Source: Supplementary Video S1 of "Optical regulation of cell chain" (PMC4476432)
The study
The authors use 980 nm laser light delivered through tapered optical fibre probes (FPs) to hold Escherichia coli (strain DH5α, suspended in diluted PBS on a glass slide) end to end in a chain, and test what a second probe does to cells in such a chain. They compare the experiments with simulated optical forces and torques.

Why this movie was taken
It is part of the basic test of the two-probe set-up. The cells are unlabelled and seen by ordinary optical microscopy with a CCD camera; there are no fluorescent markers and colours report nothing. It is a single view. FP 1, entering from the lower right, carries 30 mW and holds a chain of six E. coli at its tip. FP 2, entering from the left with a different tip shape, is on a movable microstage and is supplied with 50 mW; the angle between the probes was set to 50°. Other bacteria lie free in the suspension. No clock or scale bar is printed, and the frame interval is not stated.

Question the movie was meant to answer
When FP 2 is lit and moved near the chain, how do the cells in the chain respond, if at all?

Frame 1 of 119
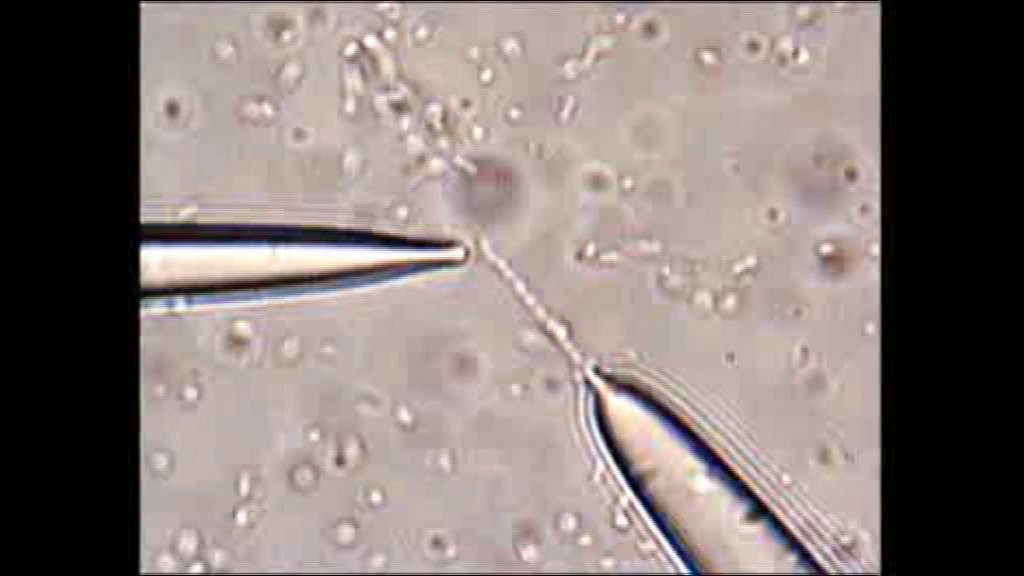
Each *E. coli* cell is a rod about one micrometre wide and a few long, whose protein-rich cytoplasm has a higher refractive index than the surrounding diluted PBS. That contrast makes the cell a small lens and light guide. Near a tapered tip, gradient forces draw the rod toward the intense light and optical torque turns its long axis along the beam. The cell then passes the light on to focus at its far pole, where it can hold the next. The chain is thus probably held by light handed from cell to cell, rather than by division septa or adhesion, and it should be vulnerable to a competing field.

Here the chain stands straight and pole to pole from the tip of FP 1, along that fibre's axis, with individual cells faintly beaded. Its far end lies just beside the tip of FP 2, yet shows no obvious bend toward or away from it. Whether FP 2 is emitting cannot be told, since 980 nm light is unseen here. Free cells lie scattered at many orientations, but a crowd lies beyond the chain on nearly the same line, perhaps pushed there by radiation pressure from FP 1. The test is whether FP 2's light can shift, turn or capture chained cells.

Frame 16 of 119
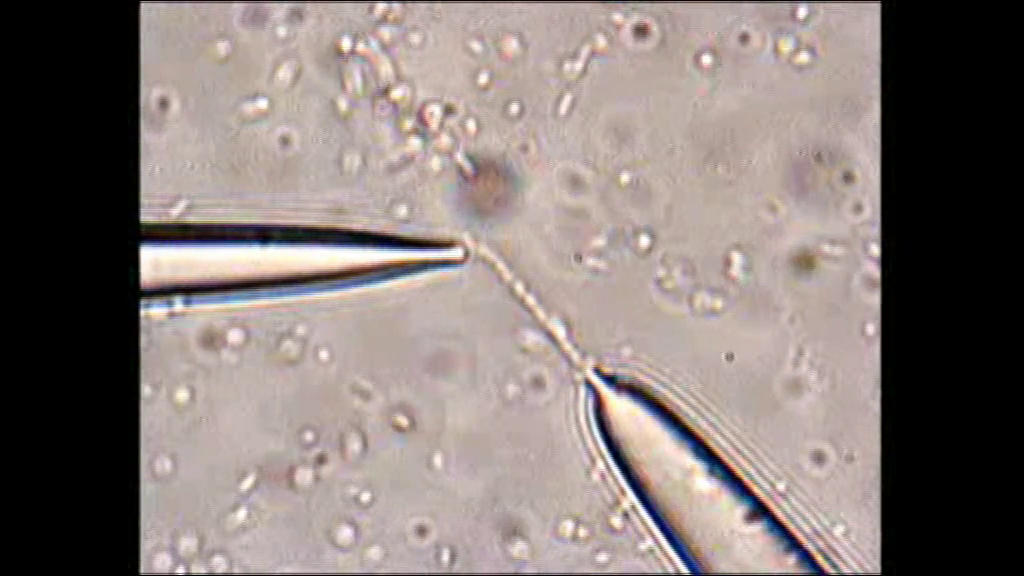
The outermost cell of the chain is beginning to yield to FP 2. From about frame 10 its free pole leans toward the second probe, unsteadily at first and by roughly ten to twenty degrees at frame 16, while the cells nearer FP 1 stay straight and in line. FP 2 has not moved, so the fibre is not pushing it. More probably FP 2 is now emitting, and its gradient force draws the pole toward the brightest light at its tip while torque turns the rod. The free cells, however, drift the same way by about a sixth of a cell length, so viscous drag may help, and a slow thermal wobble remains possible until the tilt persists.

The end cell should give way first: it is closest to FP 2 and probably receives the weakest light from FP 1. In fibre-held chains of another bacterium, cells at the loose end also move more than those near the tip (PMC12310765).

A second short body comes into view over FP 2's tip between frames 13 and 16, just beyond the end cell's pole and set off from it by a dark line. It may be a free cell drawn to the tip, so it should not be counted as part of the chain with confidence.

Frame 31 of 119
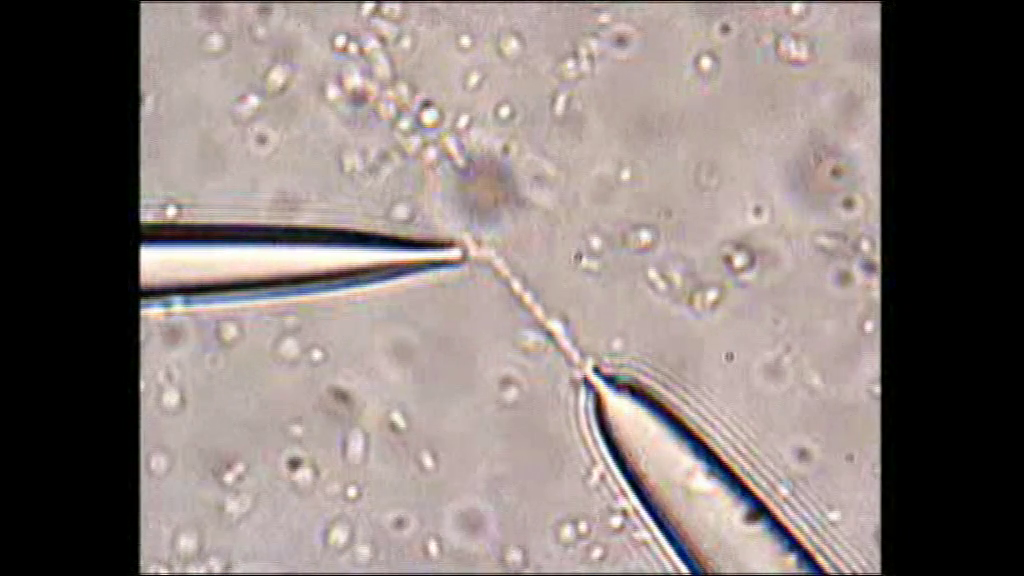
The end cell is turning from FP 1's axis onto FP 2's. Its tilt does not merely persist but grows, from about twenty degrees to forty or fifty, until the cell lies along FP 2's axis as a bridge between that tip and the fifth cell. Much of the turn follows a short advance of FP 2 by about a quarter of a cell length, which the probe then reverses. A tilt that keeps growing is not a passing thermal wobble. FP 2's torque has probably overcome the weaker guidance reaching this cell through the chain, with the contact between poles acting as a hinge. Its neighbours stay in line, probably because they lie farther from FP 2 and receive stronger light from FP 1. The short body over the tip fades and then sharpens again, so it is probably a separate cell moving in depth.

Free cells reorient, and one beside FP 2's shaft turns from lying flat to a compact spot, probably seen end-on. They also share a drift back along FP 2's axis of about a quarter of a cell length. A rod hinged at one pole would swing the same way in such a flow, so drag may assist the light here. The end cell has not visibly left the chain.

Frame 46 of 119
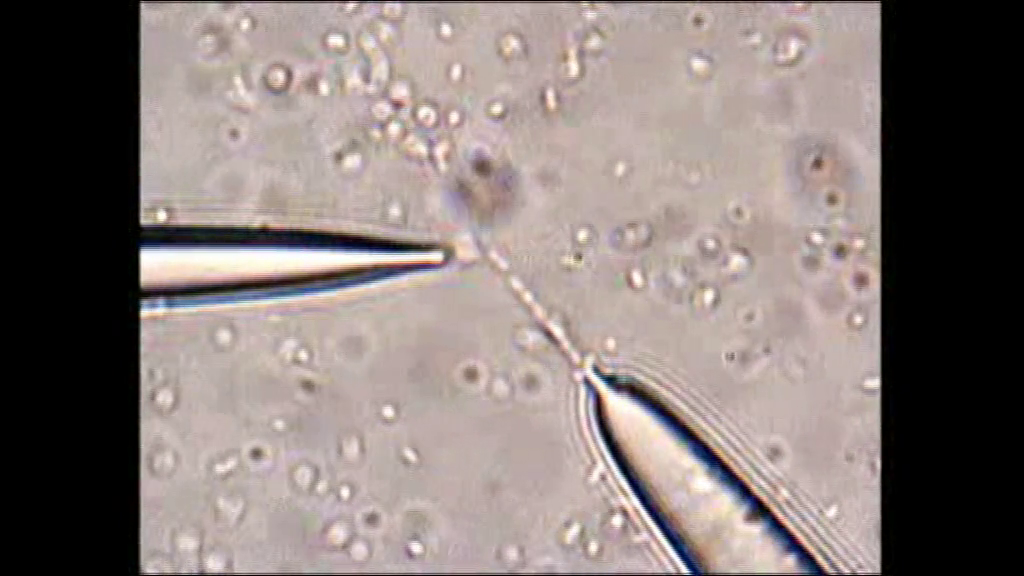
The chain is losing its end cell to FP 2. The probe draws back by about half a cell length and the end cell goes with it: the bridge to the fifth cell thins, and by about frame 40 a gap separates them. The end cell then lies at FP 2's tip with the short body already there, and the two are not resolved from one another. FP 2's gradient force and torque probably now outweigh the light reaching this cell through the chain, and a contact between poles held by light alone would part easily when pulled along a different axis.

The fifth cell, relieved of its neighbour, lies straight on FP 1's axis, so the visible row looks unbent but ends about half a cell length short of where it began. The fifth cell is not wholly secure. A gap opens behind it from about frame 32 and reaches roughly a third of a cell length or a little more, so it has slid outward while keeping FP 1's direction. FP 2, or the light scattered by the cells at its tip, may be pulling it.

Free cells drift the same way by nearly as much as FP 2 withdraws, so drag probably helps the separation and the captured cell's shift alone does not prove towing. The four inner cells do not drift at all, which shows that FP 1 still anchors them.

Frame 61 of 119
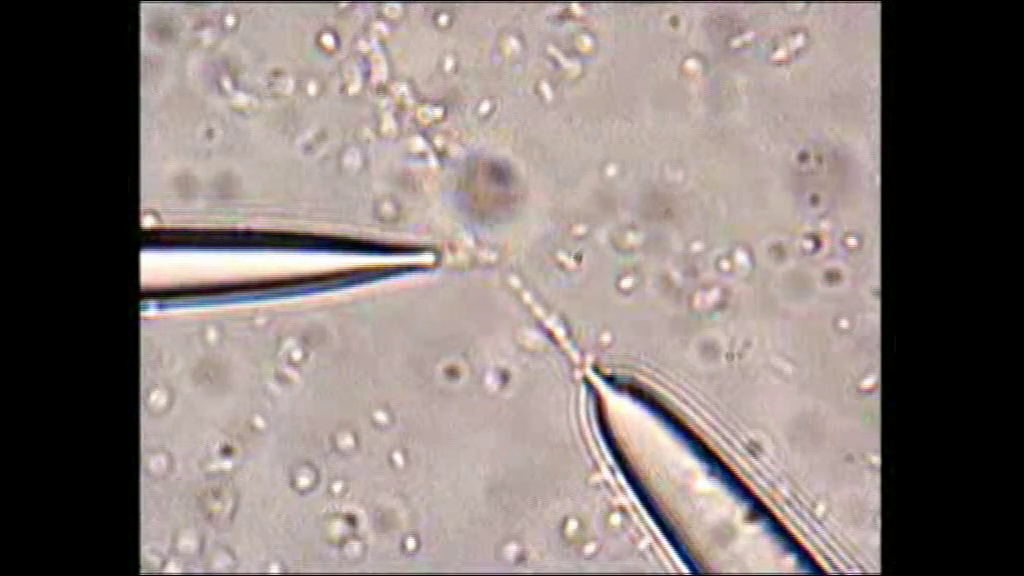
A second cell leaves the chain, and FP 2's field now holds cells that FP 1 had been holding. The gap behind the fifth cell widens to about half a cell length by frame 53. Over the next two or three frames that cell swings off FP 1's axis toward FP 2's, and four cells remain, about a third shorter in total than the original row. Slow sliding followed by an abrupt turn suggests that FP 1's hold weakens across the growing gap until FP 2's torque takes over. The cells already at FP 2's tip probably help, because a cell guides light to its far pole and refocuses it on the next, as described for E. coli assembled on a single fibre (PMC7074902).

Three bodies now lie beyond FP 2: an overlapping pair at its tip and the fifth cell beyond them. That is one more than the two cells the chain has lost, so a free cell was probably recruited as well.

The clean parting, with the remaining cells still straight on FP 1, fits poles held by light rather than adhesion. The suspension still drifts back along FP 2 by more than a third of a cell length over this interval, so drag may have helped to open the gap.

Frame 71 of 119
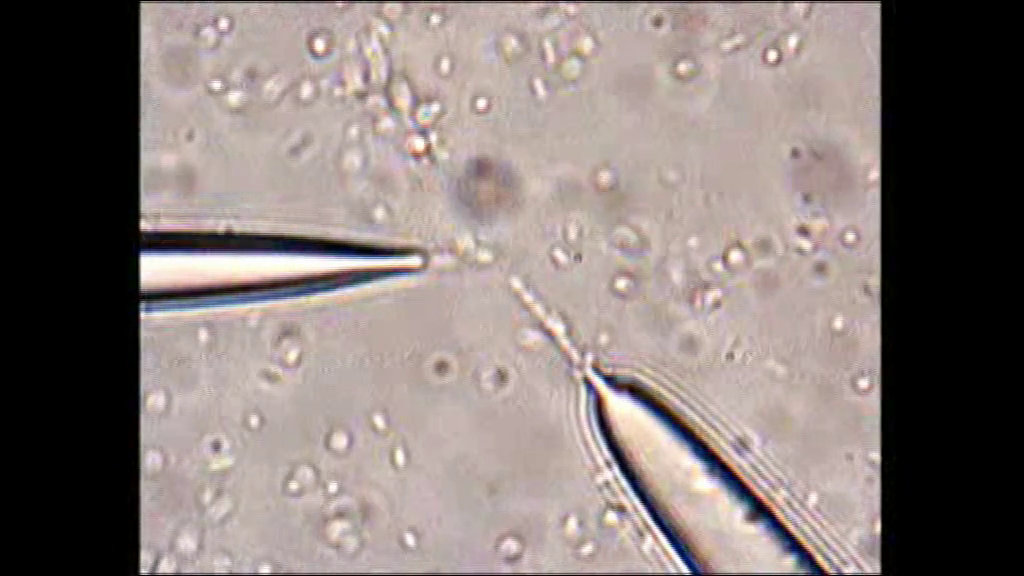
Both groups of cells keep their new partners, so the split is holding. About four cells remain straight and pole to pole on FP 1, with no visible change in length or tilt. Free cells around them drift slightly in the direction FP 2 is withdrawing, so the stationary chain is evidence that FP 1's light still anchors it. Losing its outer members has not destabilised the rest, as expected if light reaches each cell from the FP 1 side.

The transferred cells stay beyond FP 2's tip as it draws back, and their gap from the chain widens a little. Their far end follows less than the tip does, and the row looks looser, with one body lying slightly off the axis. They are probably held less tightly, perhaps because radiation pressure pushes them forward while gradient forces pull them back. Because the drift runs the same way, their shift alone does not prove towing, and a passing free cell may contribute the off-axis body.

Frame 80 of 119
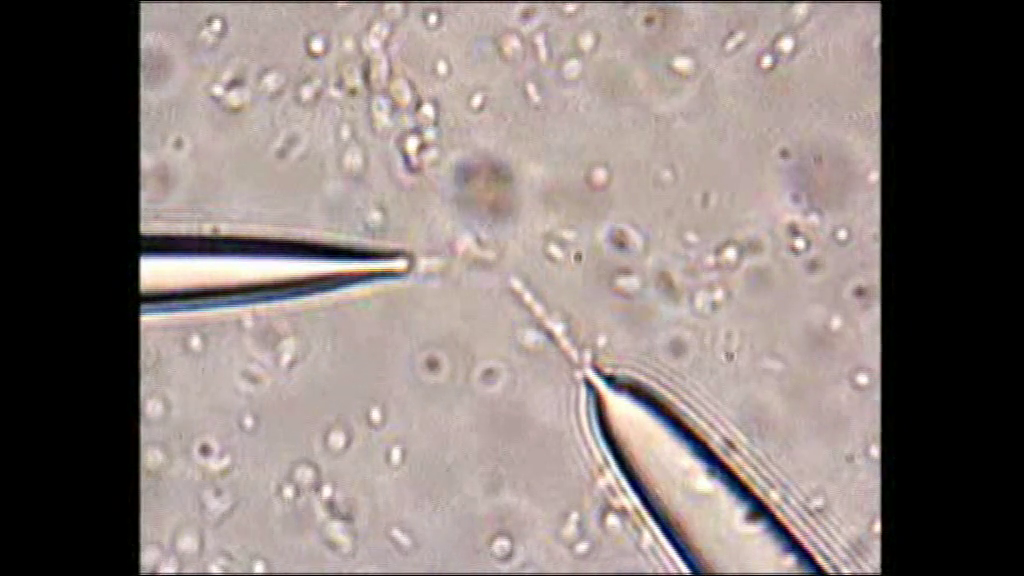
The transferred group is loosening: FP 2 appears to keep its nearest cell, while the bodies farther out are being left behind. As the probe withdraws slowly by about half a cell length, a pale body stays close to its tip, but the outer bodies shift no more than the free cells around them. The space between the two widens, and the outer bodies become fainter, probably because they tilt or leave the focal plane. This weakens the idea that FP 2 still holds its whole row. Its gradient force and guided light probably fall off too quickly across a gap or a misaligned pole, so once contact is lost the next cell is only weakly held. Forward radiation pressure could help separate them. A free cell mixed in with the row remains possible.

The four or so cells on FP 1 keep their length and direction despite this drift and the loose bodies near their free end, so the close pole-to-pole chain is still the better-held one.

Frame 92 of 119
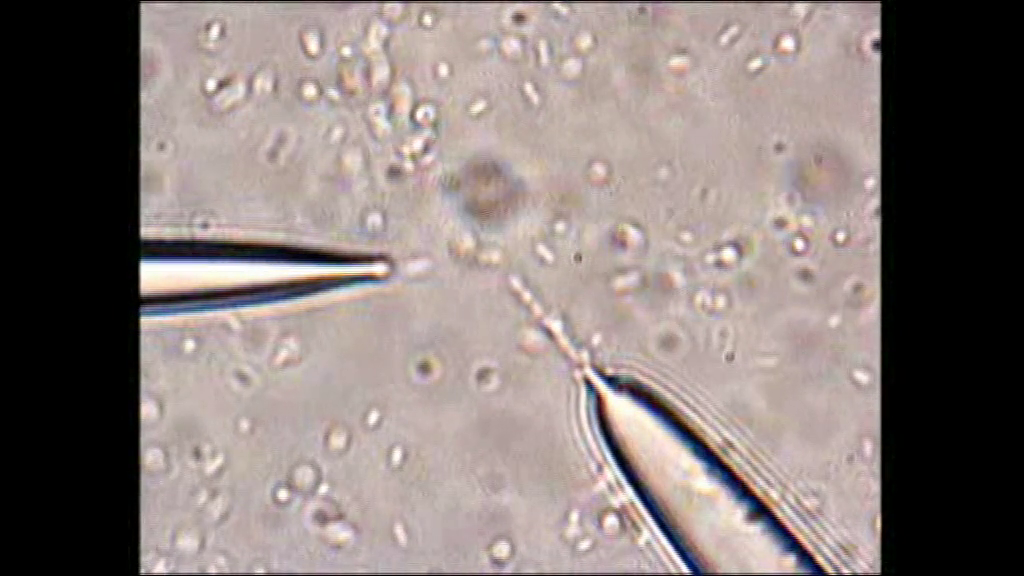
FP 2 still influences its nearest cell, but that hold now looks marginal. As the probe withdraws by roughly three-quarters of a cell length, the pale rod follows it for most of the way, moving farther than most nearby free cells. By the end it lags, with a small gap at the tip and its long axis tilted away from the probe's axis. The gradient force probably still draws it back, while viscous drag and forward radiation pressure oppose it, and the optical torque is no longer keeping it fully aligned. A drop in FP 2's power, or drift carrying the cell the same way, could also contribute.

The outer bodies stay almost where they were, near the free end of the FP 1 chain, which strengthens the view that FP 2 has lost them. FP 1 does not visibly recapture them either, probably because they lie off its axis or across a gap. Its four or so cells remain straight and in place.

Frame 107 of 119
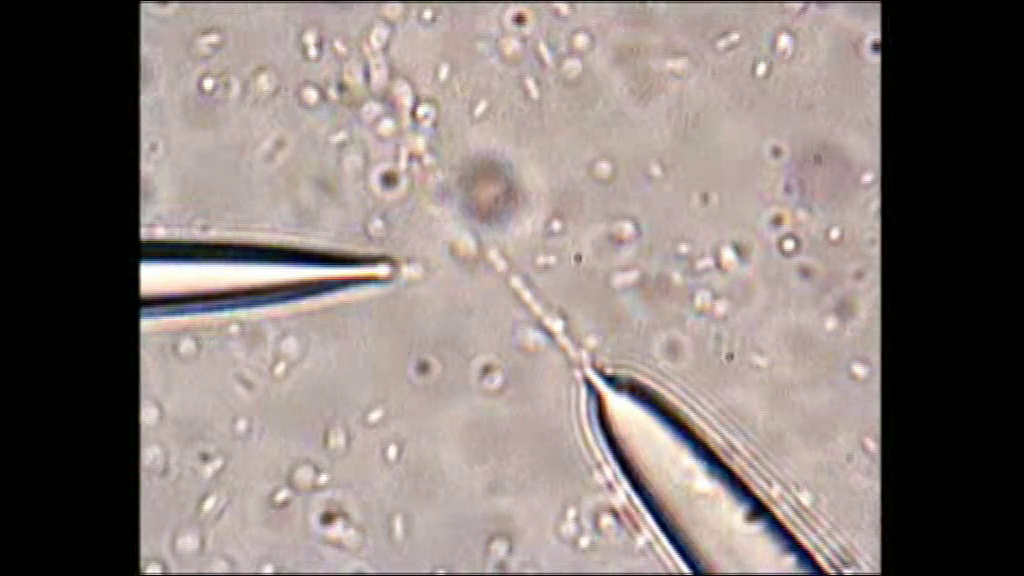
The FP 1 chain regains a member, and probably one of its own. At frames 94 to 95 the nearer of the loose bodies by its free end swings abruptly onto FP 1's axis, and the row then stays longer by roughly one cell, making about five. This body can be followed without a break back to the fifth cell that left the chain near frame 54, so an unrelated free cell is unlikely. With FP 2 now nearly three cell lengths away, light leaving the chain's last pole probably turned the rod into line and is drawing it in: the gap between them shrinks from about half a cell length to a little over a third but does not close. The drift of the suspension also stopped just before the capture, so there is less drag to resist. Another compact body remains just past the new end, not clearly joined.

FP 2 has nearly stopped, and its own cell closes the gap, turns back along the probe's axis and settles at the tip. This supports a hold still acting: with the withdrawal and the drift both ended, the gradient force probably has less drag to overcome. The cell later looks shorter, probably because it tilts out of the focal plane. Each probe thus keeps its own cells.

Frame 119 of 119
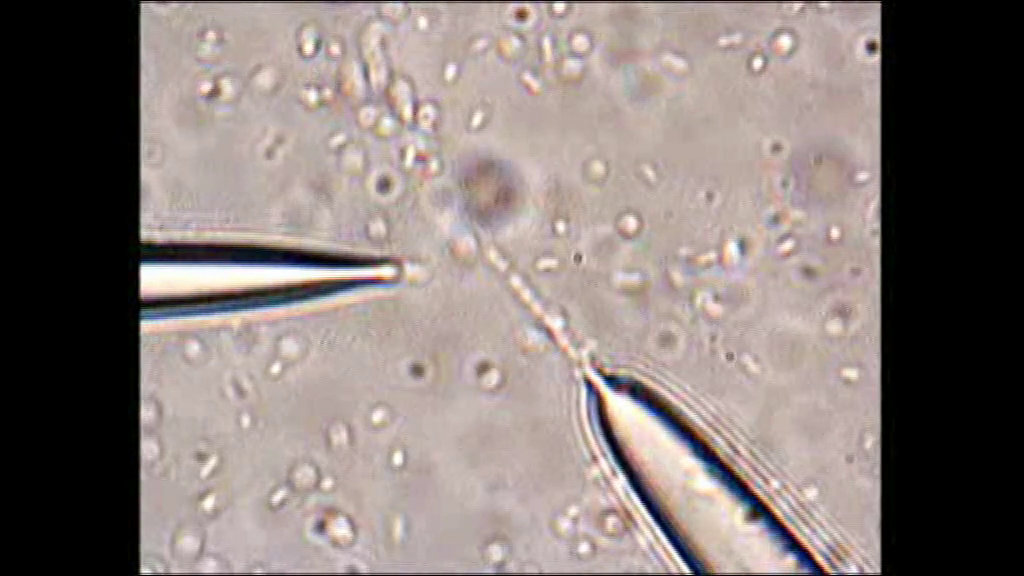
Both optical holds have settled. The five or so cells on FP 1 stay straight, including the regained one, while free cells nearby keep turning and shifting focus. The small gap in front of the regained cell continues to narrow, to about a third of a cell length, so the cell is still being drawn inward. That persistence supports true recapture by light leaving the chain's last pole rather than chance alignment. The compact body just beyond the end still has not clearly joined, probably because it lies off the beam's axis or out of focus.

FP 2 edges slightly back toward the chain, and its faint cell stays at the tip without visibly disturbing the others, so its influence does not visibly reach the chain across nearly three cell lengths.

Taken together, the movie shows that the chain responds locally: its end cell bent and left, the next cell left and later returned, and the inner four held. That fits contacts maintained by light rather than adhesion. The suspension drifted the way the cells were drawn until shortly before the return, so drag may have aided the losses, and the moment FP 2 was lit remains unknown.

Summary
Each *E. coli* rod has a higher refractive index than the surrounding PBS, so it can be trapped by light and probably passes light on to the next cell. At frame 1, FP 1 holds a straight, pole-to-pole chain. By frame 16 the outermost cell is leaning toward FP 2, and a separate short body has appeared at that tip. By frame 31 the end cell has turned onto FP 2's axis while the inner cells stay aligned. As FP 2 withdraws, the end cell parts from the chain near frame 40. The fifth cell slides outward along FP 1's axis and then swings off it at frames 53 to 55, leaving four. Three bodies then lie beyond FP 2, one more than the chain lost. FP 2 keeps only its nearest cell, which lags and tilts by frame 92. At frames 94 to 95 the fifth cell swings back onto FP 1's axis and stays to frame 119, while the gap in front of it narrows. FP 2's cell realigns at its tip once withdrawal stops. The frame interval is unknown, so no rates can be given.

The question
The chain responds locally: its end cell turns toward FP 2 and leaves, the next cell follows, and the inner four keep their position and alignment. Frames 16 and 31 show the turning, frames 40 and 54 the two losses, and frames 95 to 119 the return of one cell. FP 2 ends with one cell, which may be the former end cell or the extra body, since the two overlapped at its tip.

The movie answers this partly. The response is clear, but 980 nm light is unseen here and no unlit approach is shown, so the moment of illumination and a purely optical cause are inferred. Free cells also drift back along FP 2's axis from the start until about frame 92, by more than one cell length in all, so drag may have aided the bending and losses. The paper's second video shows that capture is not inevitable: there an end cell bent onto FP 2's axis stays with the chain and swings back into line after FP 2 withdraws. The power used in that video is not known here.

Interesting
1. The chain regains the cell it lost last (frames 94 to 119), and draws it inward across a short gap. The last pole may act as a weak trap that can rebuild the chain. I am confident of the gain and fairly confident of the cell's identity, less so of the mechanism. Switching FP 1 off and on after a break would test it.

2. The drift ends just before the lost cell returns and FP 2's cell realigns. Drag may therefore help to set which weakly held cells are kept. I have moderate confidence in the timing and low confidence in the cause, since FP 2 stops at about the same time. Repeating the withdrawal in still fluid, and with FP 2 unlit, would separate the two.

3. A crowd of cells lies beyond the chain, close to FP 1's axis at first. It shifts with the suspension by about one cell length, which argues against firm adhesion to the glass. Radiation pressure may have collected it, or the cells may stick loosely to each other. The crowd is clear, its cause uncertain. Switching FP 1 off would show whether it disperses.

